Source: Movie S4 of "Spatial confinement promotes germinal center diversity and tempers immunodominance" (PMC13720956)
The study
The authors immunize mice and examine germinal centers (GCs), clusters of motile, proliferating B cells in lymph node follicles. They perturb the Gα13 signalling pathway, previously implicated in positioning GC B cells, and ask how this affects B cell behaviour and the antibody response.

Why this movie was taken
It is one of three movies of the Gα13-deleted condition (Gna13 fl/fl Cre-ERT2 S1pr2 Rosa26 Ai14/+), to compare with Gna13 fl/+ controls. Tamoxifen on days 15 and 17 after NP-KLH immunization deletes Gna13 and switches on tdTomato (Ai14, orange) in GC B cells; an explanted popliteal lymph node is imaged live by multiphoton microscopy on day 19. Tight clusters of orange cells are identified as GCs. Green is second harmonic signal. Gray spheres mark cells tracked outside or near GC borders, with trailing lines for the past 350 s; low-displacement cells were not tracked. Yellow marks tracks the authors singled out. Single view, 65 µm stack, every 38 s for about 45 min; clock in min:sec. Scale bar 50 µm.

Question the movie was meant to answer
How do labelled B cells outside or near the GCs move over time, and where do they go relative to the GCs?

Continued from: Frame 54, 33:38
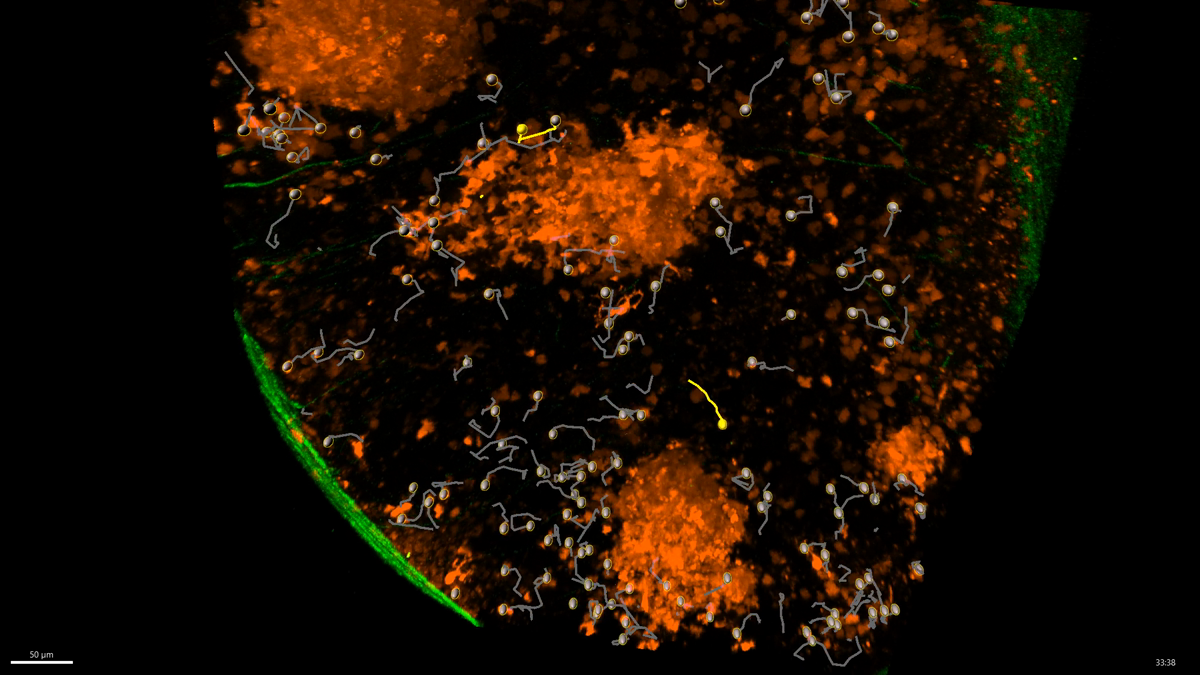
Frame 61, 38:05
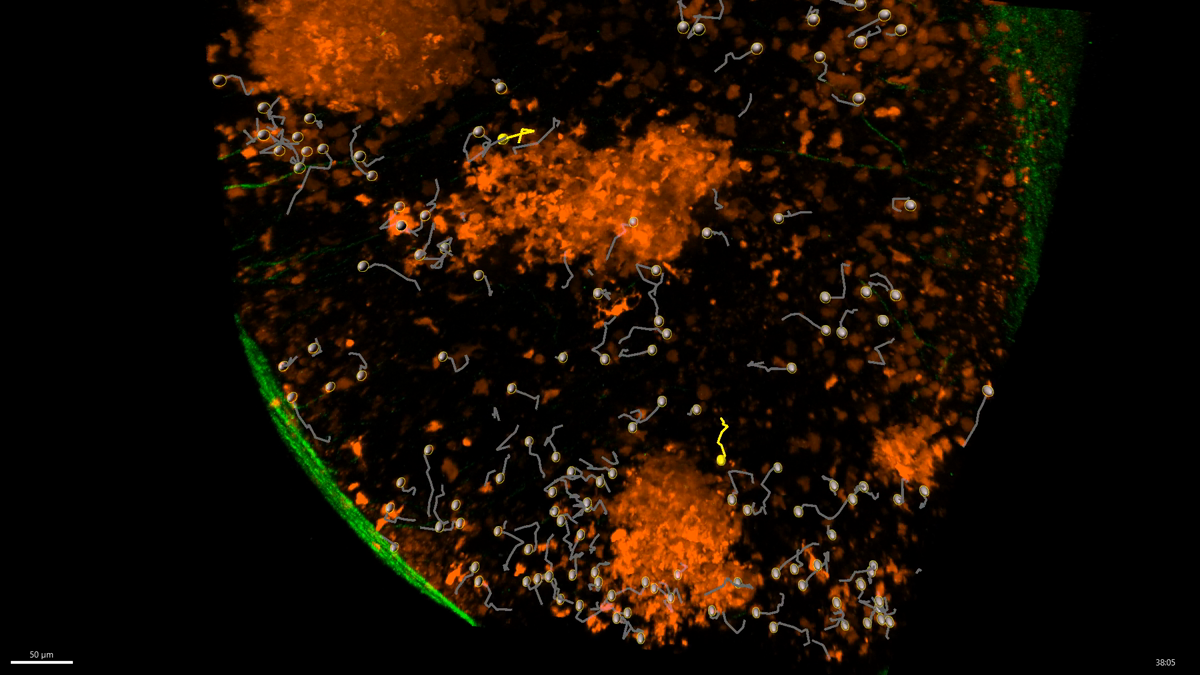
A second highlighted cell now reaches the central GC, while the third nears the lowest one. The second backtracks briefly, then advances to the central GC's upper border near its loose flank and stalls within about 10 µm, still without clear entry. Because it was first tracked beside the uppermost GC, it too has moved from one GC's edge to another's, but slowly and along a winding path, about 60 µm net in over half an hour.

The third highlighted cell nearly pauses for about a minute, then resumes at roughly 8 µm/min, coming within about 20-30 µm of the lowest GC. Having left the central GC's surroundings, it has crossed most of the space between the two, so a Gα13-deleted cell can probably still follow attractants toward a GC, although persistent wandering remains possible.

From the lower border, another tracked cell moves about 20 µm deeper into the central GC's outline, though an earlier cell did so and came out. Others leave: one travels about 40 µm outward past the branched cell, another a similar distance from below the loose group. The loose group now looks more separate from the GC, so its earlier apparent merging was not lasting. The dense GCs persist.

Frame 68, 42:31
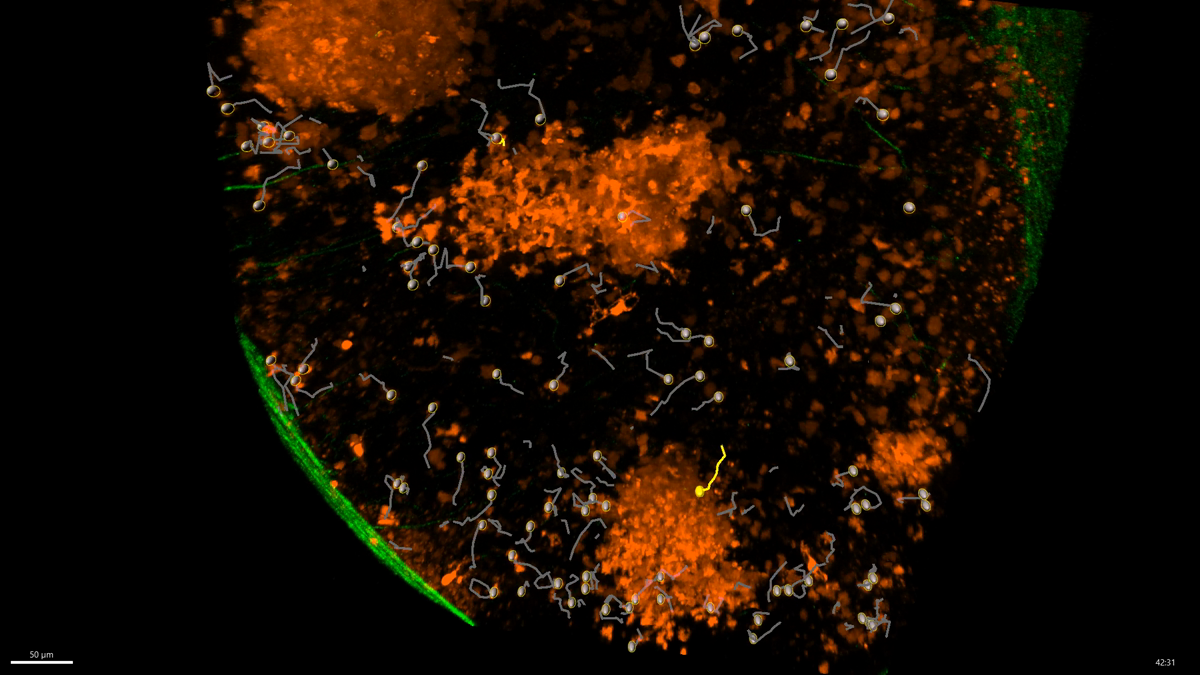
The third highlighted cell completes its approach to the lowest GC, crawling about 30 µm across the border until it overlies the packed cells, then slowing over the last two minutes. This strengthens the case that a Gα13-deleted cell can travel from one GC's neighbourhood to another, perhaps guided by CXCL13. Crowding, adhesion or a change in cues could explain the slowdown; depth overlap and persistent wandering are not excluded, and retention is untested.

At the central GC, the second highlighted cell's track ends at the upper border, leaving its fate unknown, while another cell runs about 40 µm out of the gap toward that border. The tracked cell that moved inward earlier now turns within the outline, unlike the one that passed through, so entry remains possible.

Departures continue: a cell leaves the loose group for the gap, covering about 37 µm. All the dense GCs persist, with no proven net flow.

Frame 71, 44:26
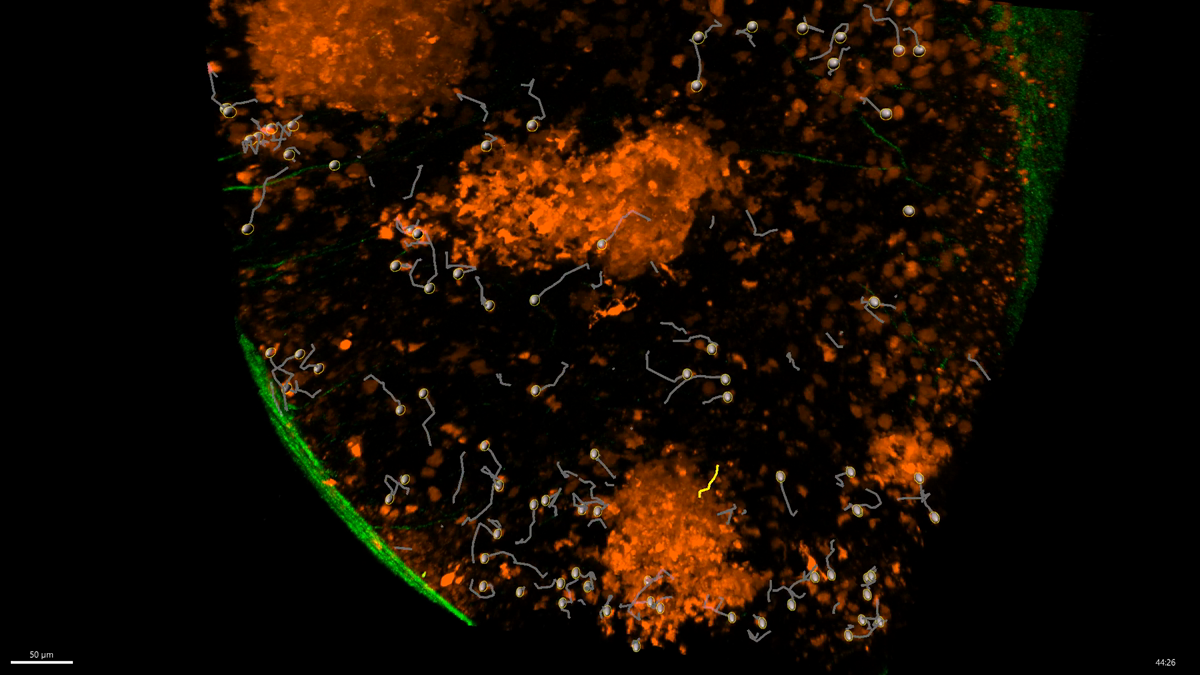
The third highlighted cell stays at the lowest GC for as long as it is followed. It barely moves over the dense cells before its track stops. This stall fits capture in a crowded GC, but a minute or two is too short to show retention, and losing a cell among labelled neighbours would look the same.

The central GC shows looser behaviour. The tracked cell that turned within its outline speeds up to about 28 µm in two minutes (roughly 15 µm/min), heading for the lower border. That weakens my argument that turning favoured entry. Just outside that border, another cell crawls about 25 µm away, while on the upper border the recent gap runner almost stops.

As the recording nears its end, the GCs remain dense amid two-way traffic. Gα13-deleted cells can evidently still roam widely and approach GCs, probably guided by remaining attractants, but only the controls can show whether such wandering is abnormal.

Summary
GC B cells crawl continuously. Attractants such as CXCL13 are known to bring them into follicles, while S1PR2 signalling through Gα13 and Rho normally confines them to the GC [PMC11362015]. Here, days after Gna13 deletion, tdTomato⁺ cells outside the GCs remain motile, many at roughly 3-15 µm/min, with turns and pauses and no shared direction. Traffic at GC borders runs both ways from 3:11. Cells gather near the central GC from 9:32, but one that overlies it from 12:42 to 19:41 comes out at the lower border by 24:07, so arrival did not mean retention. Three highlighted cells travel between GCs. Two start at the edge of the uppermost GC (3:11-6:21): one overlies the central GC's loose flank by 28:34, about 120 µm away, and the other reaches its upper border by 38:05. The third starts about 30 µm outside the central GC (12:42), pauses beside a branched cell (15:52-19:41), then overlies the rim of the lowest GC by 42:31, about 175 µm net. The GCs remain dense throughout, so wandering did not disperse them within 45 minutes.

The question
Labelled cells outside the GCs roam between them, skirt their borders, approach them and move away, and some go from the edge of one GC to another. The movie's legend scores the highlighted tracks as trafficking from one GC to another. The crossings themselves are visible; exit from the first GC and entry into the second are not, because a projected stack hides depth, tracks begin outside the GCs and they end among similarly labelled cells. Retention and net flow are unproven.

Labelled cells also crawl outside GCs in the three Gna13 fl/+ movies, at similar speeds, so motility alone is not the difference. None of those movies carries a highlighted crossing, whereas all three deleted movies do. Tracked cells more than 20 µm outside GCs are also denser after deletion: about 5-7 per 10,000 µm² against 2.5-3.3 in controls. This fits loss of confinement rather than faster movement. Omitting slow cells, differing GC sizes and only three movies per group limit it. GC-derived B cells with intact Gα13 can also leave and head back toward a GC [PMC9072412], so return need not depend on deletion.

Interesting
1. Tracked cells crowd around the stationary branched cell below the central GC: about 3-5 lie within 25 µm of it around 15-25 minutes, against about one or fewer on average at the same distance from that GC, and the crowd then fades. One highlighted cell lingers there before leaving. It may be a macrophage; tingible body macrophages are stationary and capture dead B cell fragments [PMC7614509]. The crowding is clear but brief, and contact is not shown; macrophage markers and contact times in 3D would test it.

2. Several cells follow the central GC's upper border rather than crossing it (33:38), and three use nearly one path to its loose flank (9:32-12:42). Stromal fibres or packed cells could guide them. I am fairly confident of the paths but not the cause; imaging labelled stroma or follicular dendritic cells would help.

3. The GCs stay compact although cells at their edges move freely. The central and lowest outlines shrink by about 15%, but all GCs dim by about a third, so fading or depth change could explain it rather than loss of cells. Attractants or adhesion may maintain the clusters, or deletion may be incomplete or too recent. Measuring Gα13 in tdTomato⁺ cells, blocking CXCR5, and photoconverting GC cells to follow exchange over hours would separate these explanations.

